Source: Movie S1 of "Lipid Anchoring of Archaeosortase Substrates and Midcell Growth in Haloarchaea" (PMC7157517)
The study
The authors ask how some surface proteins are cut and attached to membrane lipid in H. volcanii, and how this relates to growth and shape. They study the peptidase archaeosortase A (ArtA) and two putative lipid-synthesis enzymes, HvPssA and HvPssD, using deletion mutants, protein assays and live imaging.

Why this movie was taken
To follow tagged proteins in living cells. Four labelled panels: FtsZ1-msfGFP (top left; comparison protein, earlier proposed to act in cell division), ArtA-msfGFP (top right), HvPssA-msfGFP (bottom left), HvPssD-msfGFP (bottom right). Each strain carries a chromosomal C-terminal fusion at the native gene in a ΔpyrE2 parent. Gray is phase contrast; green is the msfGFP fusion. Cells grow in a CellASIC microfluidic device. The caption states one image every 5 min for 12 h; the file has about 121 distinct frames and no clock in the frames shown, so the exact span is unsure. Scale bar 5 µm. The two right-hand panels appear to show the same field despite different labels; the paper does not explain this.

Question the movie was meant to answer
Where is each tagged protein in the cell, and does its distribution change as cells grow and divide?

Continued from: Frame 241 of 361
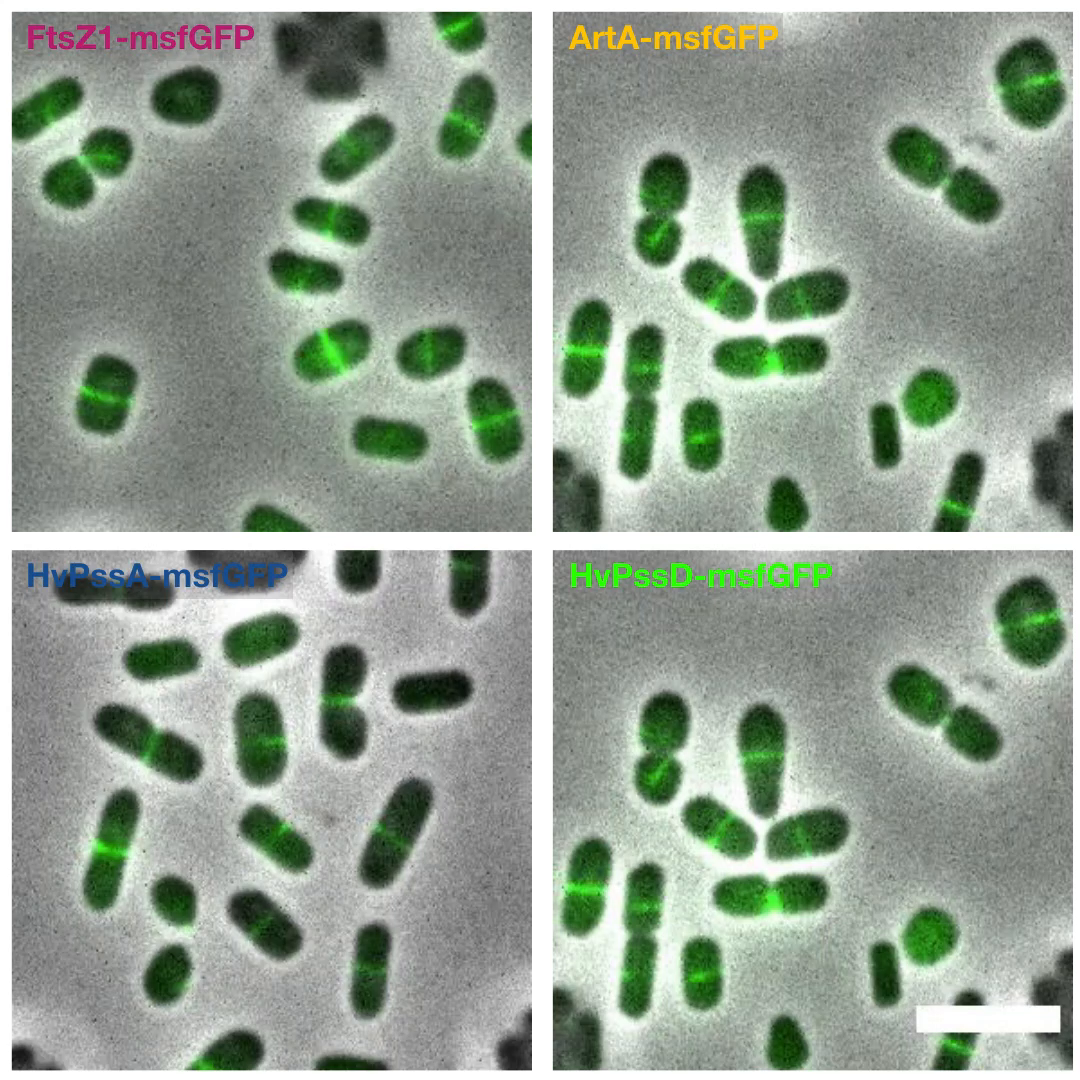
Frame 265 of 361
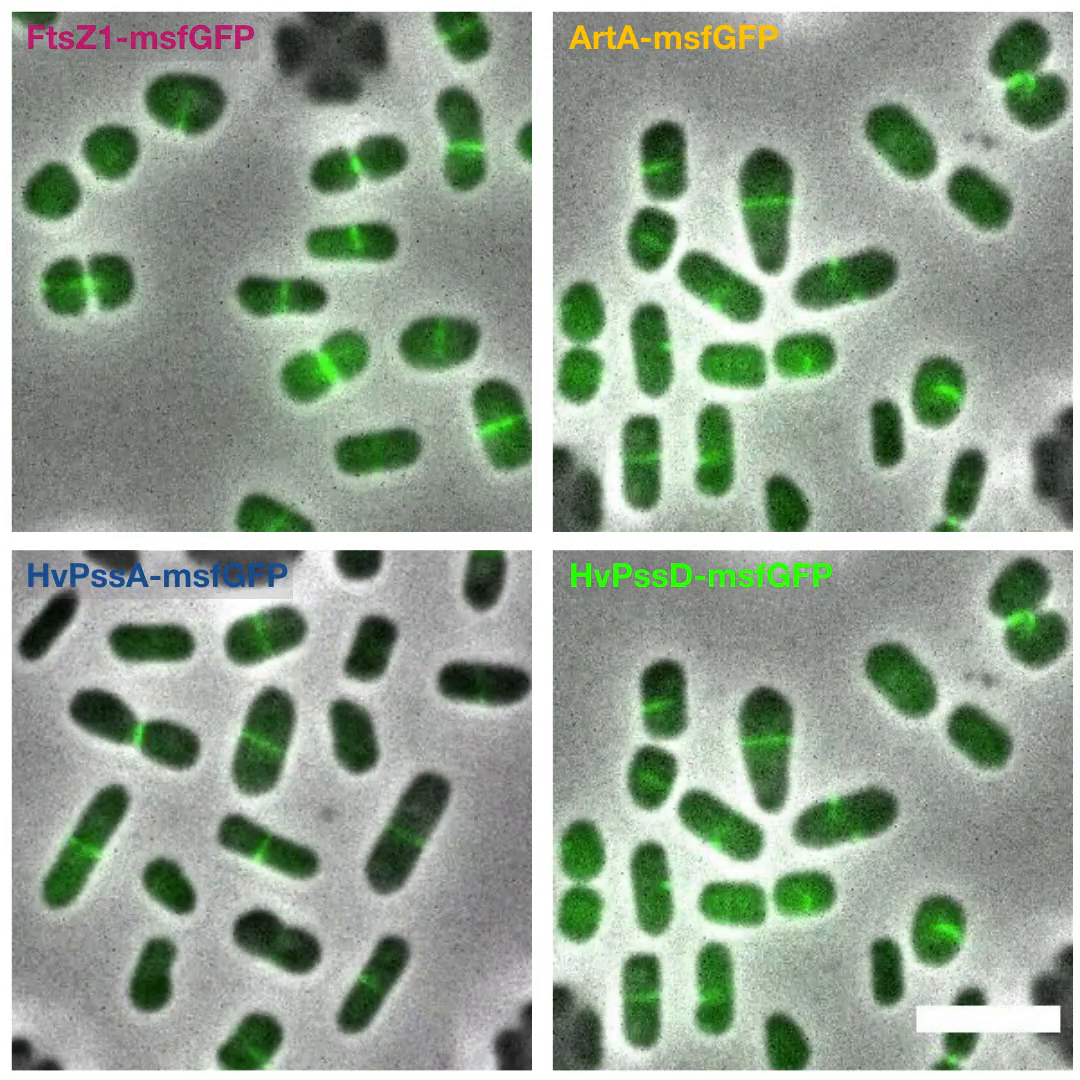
Still replaying, the cells show how widely constriction speed varies. One HvPssA rod narrows gradually from about 1.0 to 0.75 µm over seven acquisitions, and only then faster, with HvPssA at its neck throughout. The strongly banded right-hand plate instead cleaves deeply in about three. Narrowing of the membrane can therefore itself be the slow part of division, separately from the final cut.

After the HvPssA rod with the one-sided indentation separates, one daughter holds a compact focus that brightens and vanishes within about three acquisitions; lying away from the new pole, it may be a failed reassembly as well as a ring remnant. Another HvPssA rod indents as its band fades and then returns, so label strength at a waist fluctuates. A diffuse newborn and a plump neighbour build crossbands, while the brightest long rod stays uncut.

In the right-hand strain, a diffuse round cell forms a focus that extends into a partial band; several finished daughters remain diffuse or patchy.

FtsZ1 is concentrated at the necks of two deeply cut cells, while two neighbouring rods elongate with uncut bands.

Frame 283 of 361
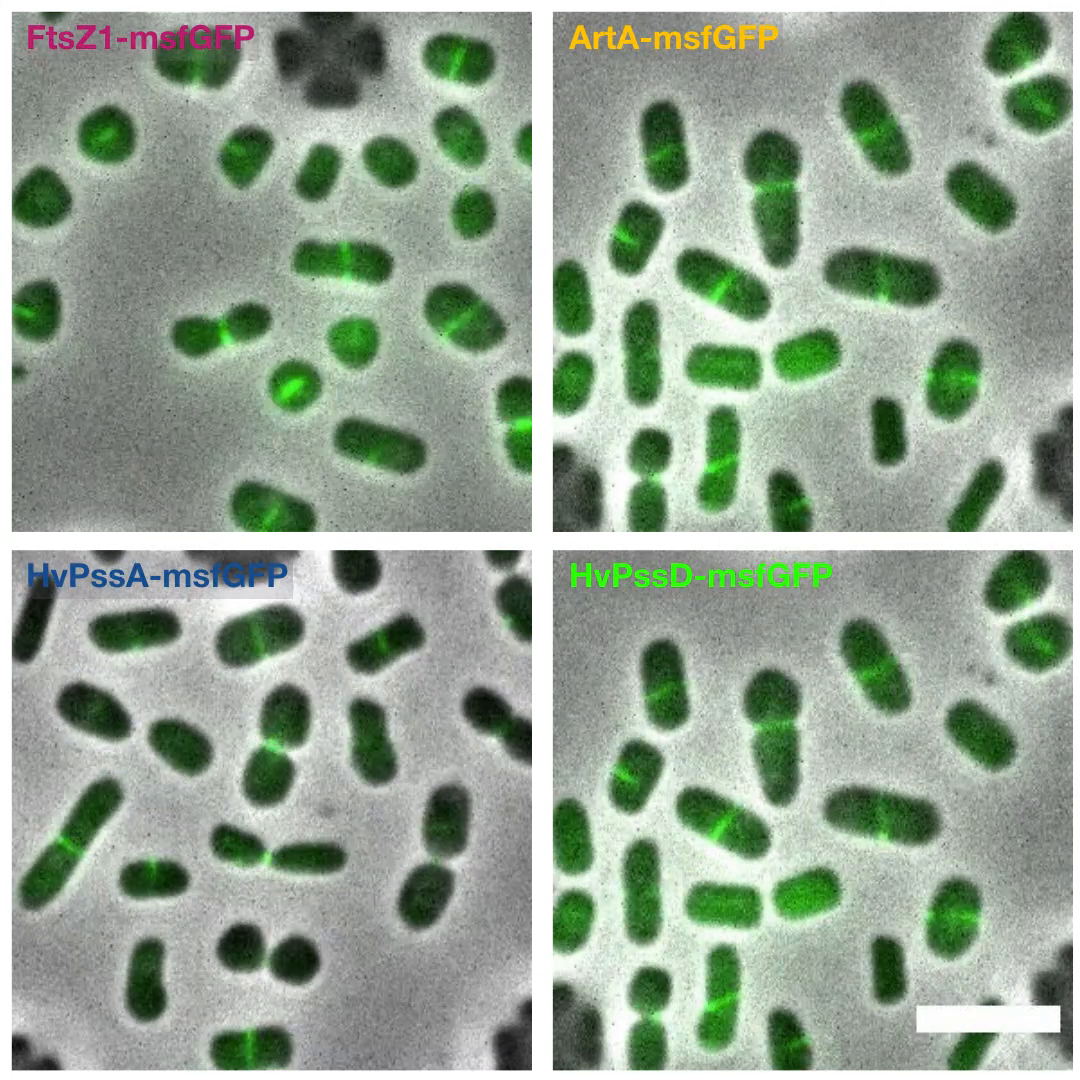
In this replayed stretch, a shared midcell band outlasts very different waiting times, then follows the membrane inward. In the HvPssA strain, three banded rods, including a plump one, neck deeply within about six acquisitions. HvPssA concentrates at each neck and has nearly gone from the most separated pair. The slowly narrowing rod finally separates, leaving mostly diffuse daughters. The rod whose band had faded as it indented has clear signal at its neck, so the earlier loss was temporary or a focus effect. Two shorter rods gain crossbands.

The tapered right-hand cell forms a waist at its long-held band, while several diffuse or patchy cells build crossbands; the round cell's partial band spans a more elongated body.

FtsZ1 disperses from several finished divisions, but one round daughter quickly assembles a bright band toward its diffuse sister, consistent with unequal reuse. Of two waiting FtsZ1 rods, one constricts to a neck of about 0.7 µm and then stops there; its neighbour keeps an uncut band. Having a band and starting to constrict are thus no guarantee of finishing.

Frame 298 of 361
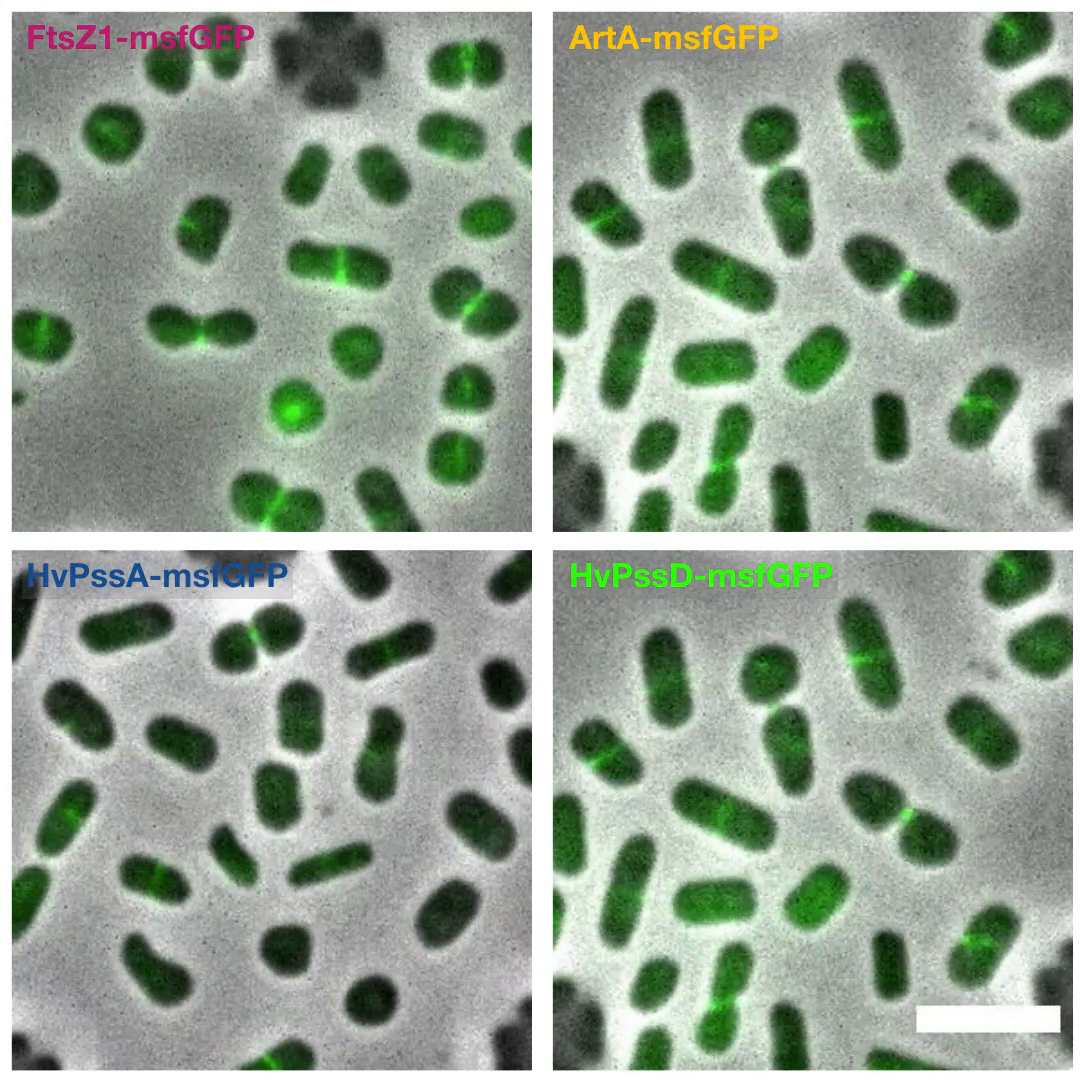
FtsZ1 can reassemble in both sisters while they still sit side by side: in this replay, each daughter of one division carries a band running toward its sister, roughly perpendicular to the old plane. Protein reuse therefore need not be one-sided. The round FtsZ1 daughter instead keeps its bright band for several acquisitions, then collapses it to a compact focus without pinching, probably as its filaments condense, though rolling could contribute. The stretched FtsZ1 pair stays stalled, its neck unchanged at about 0.7 µm.

Several waiting HvPssA cells commit. A plump rod holds its band, then notches and necks deeply within about three acquisitions. The longest rod separates after its long wait. A bent, slightly waisted cell gains a crossband that then fades, so recruitment can also follow initial narrowing.

In the right-hand strain, a straight banded rod crowds the fusion into a neck spot as it cleaves, while the tapered cell has nearly or fully separated, with little signal left between its halves. Another rod's strong band weakens without constriction. These are cells already followed, so their outcomes are not counted again.

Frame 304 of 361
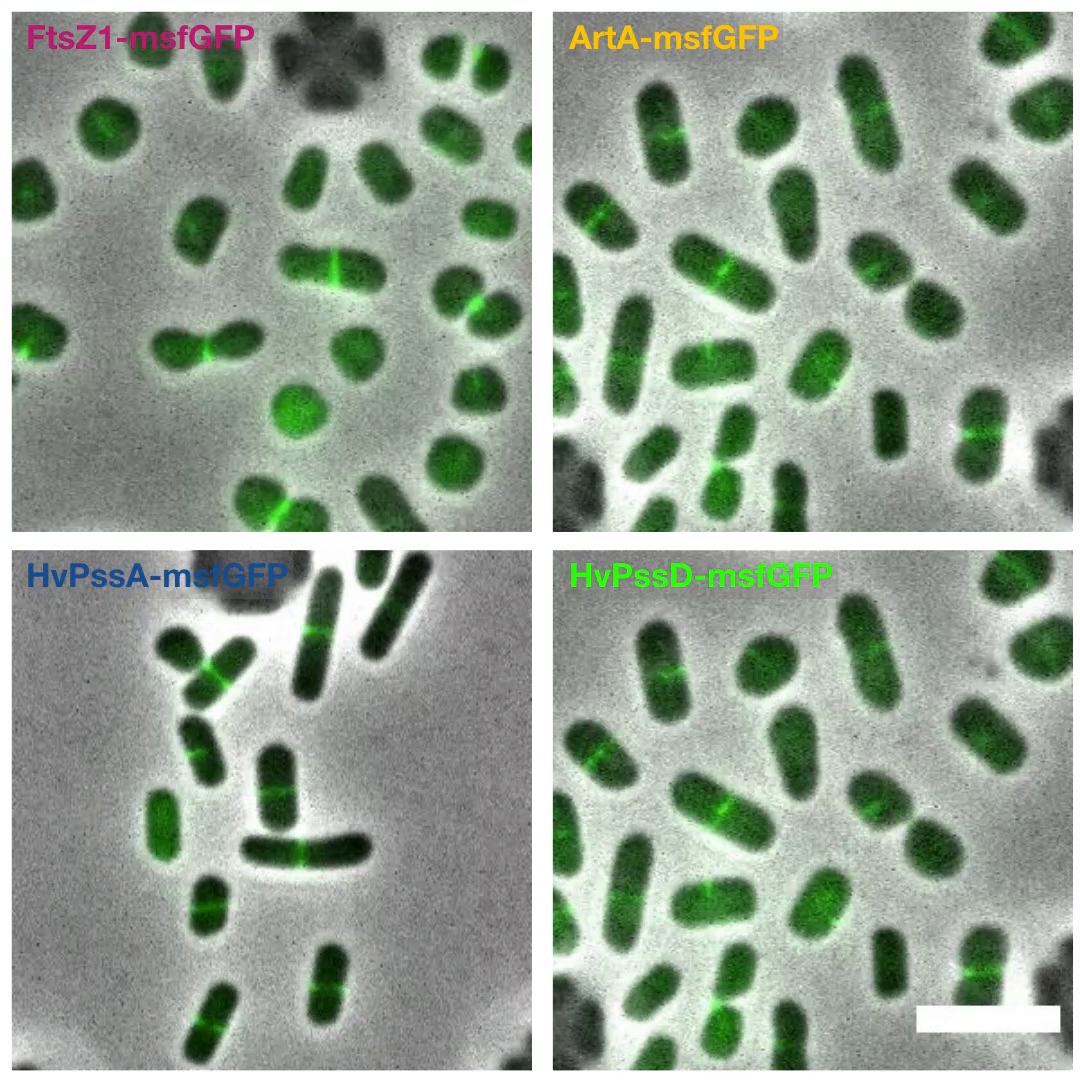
FtsZ1 takes apart the bands it assembled early in daughter cells, as the replay shows again. The two sisters that each carried a band toward the other are mostly diffuse about two acquisitions later, and the round daughter's compact focus has spread evenly through the cell. That focus was therefore probably a brief, collapsed assembly, and two-sided reuse does not guarantee lasting rings. Elsewhere, an FtsZ1 band narrows to a neck spot, while the stretched pair remains stalled.

In the right-hand strain, neck signal disappears as a pair separates or nearly does; one daughter then gains a patch while the other stays diffuse. Two unpinched rods sharpen weak bands into crossbands, a third's band weakens, and another cell forms a waist at a clearer band.

The HvPssA panel has run out once more and begins a third pass from its opening field, so its slim rods are the starting cells and not a response. Its early bands include one that is brighter on the side facing a touching cell; it already spans the rod, so this does not show recruitment spreading round the envelope.

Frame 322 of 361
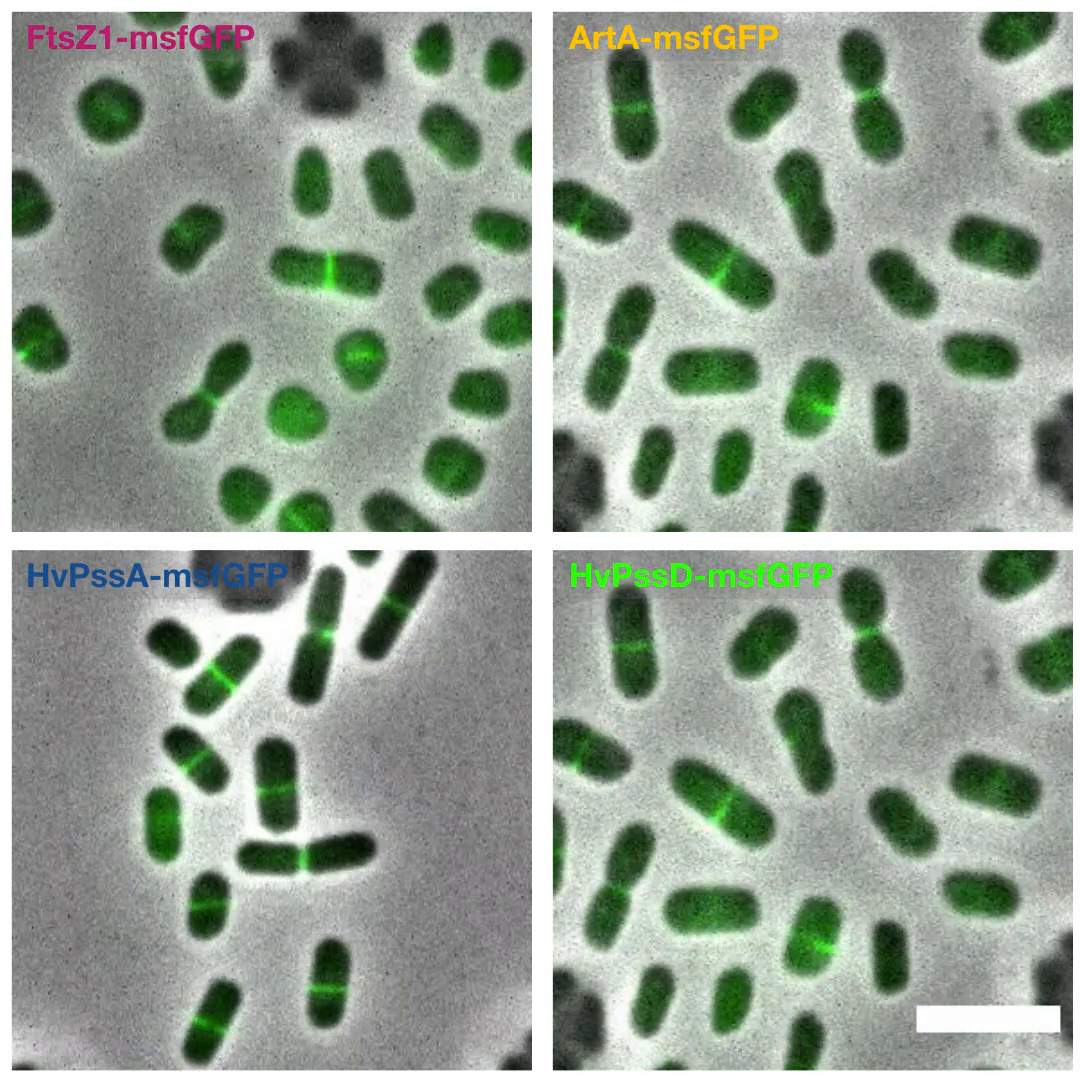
Cells commit to division with little regard to how strongly they are labelled. In the right-hand replay, two long rods with only weak crossbands wait for about three acquisitions, then form deep necks within the next two or three, keeping the fusion at the neck; the brighter-banded rod between them stays uncut. The constriction trigger therefore probably does not depend on how much of this fusion has accumulated. A tapered cell also gains a waist with only faint signal there.

HvPssA, on its third pass, narrows with the membrane in the long bent rod and in another that began with a straight-sided band. A dark, long rod gains a clear crossband, and a shorter one completes its edge patch, fitting recruitment before constriction.

Assembly again has different outcomes: a right-hand oval cell's focus moves to one edge and grows inward as a partial band, while its neighbour's edge patch fades.

FtsZ1 leaves two finished divisions and builds a band in a rounded cell. The long banded FtsZ1 rod stays largely uncut. The stretched pair's neck keeps its width of about 0.7 µm while FtsZ1 there dims, so the stall is not explained by a ring that simply keeps shrinking slowly.

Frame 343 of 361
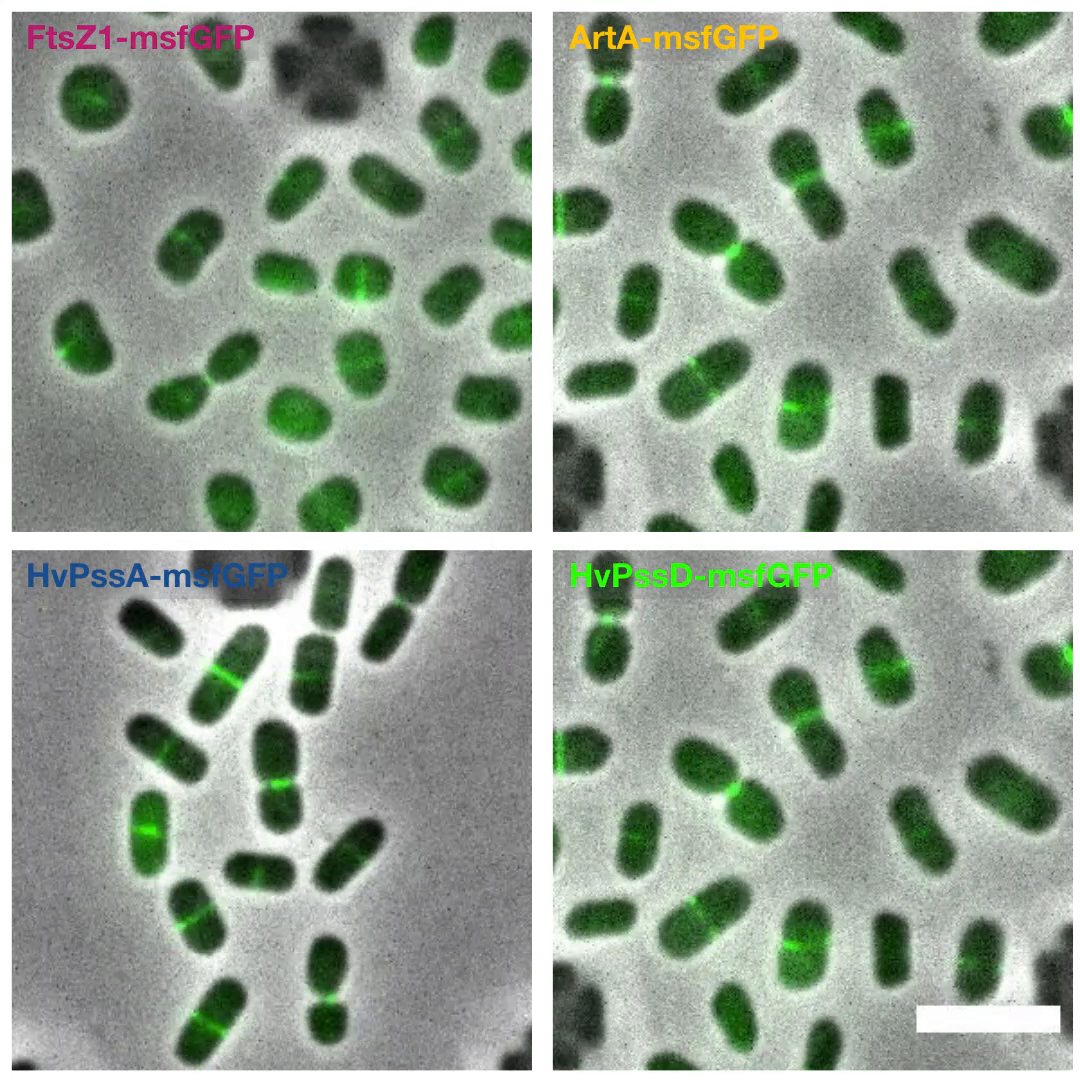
FtsZ1 finishes one ring and quickly starts another assembly: in this replay, the long rod keeps its band for about one acquisition, then closes from roughly 1.0 µm within about four and parts soon after. One daughter immediately carries a bright band parallel to the old plane, while its sister is more diffuse. This is consistent with unequal reuse and shows that plane orientation is not fixed. In the stalled pair, FtsZ1 first brightens at the neck; the neck then closes within about three acquisitions and the signal is lost. Once it resumes, the pair constricts as fast as the rod that never stalled.

In the right-hand strain, the brighter rod that had stayed uncut now cleaves, crowding the fusion into its neck, and another banded rod goes from nearly straight to deeply necked in about one acquisition. The tapered cell's waist gains a clear band, so its earlier faint signal may have reflected recruitment still under way. A rod builds an edge patch into a crossband, and one newborn gains a strong band.

HvPssA, on its third pass, leaves two completed divisions, and a daughter of each regains a faint band. Three other HvPssA rods constrict at their bands.

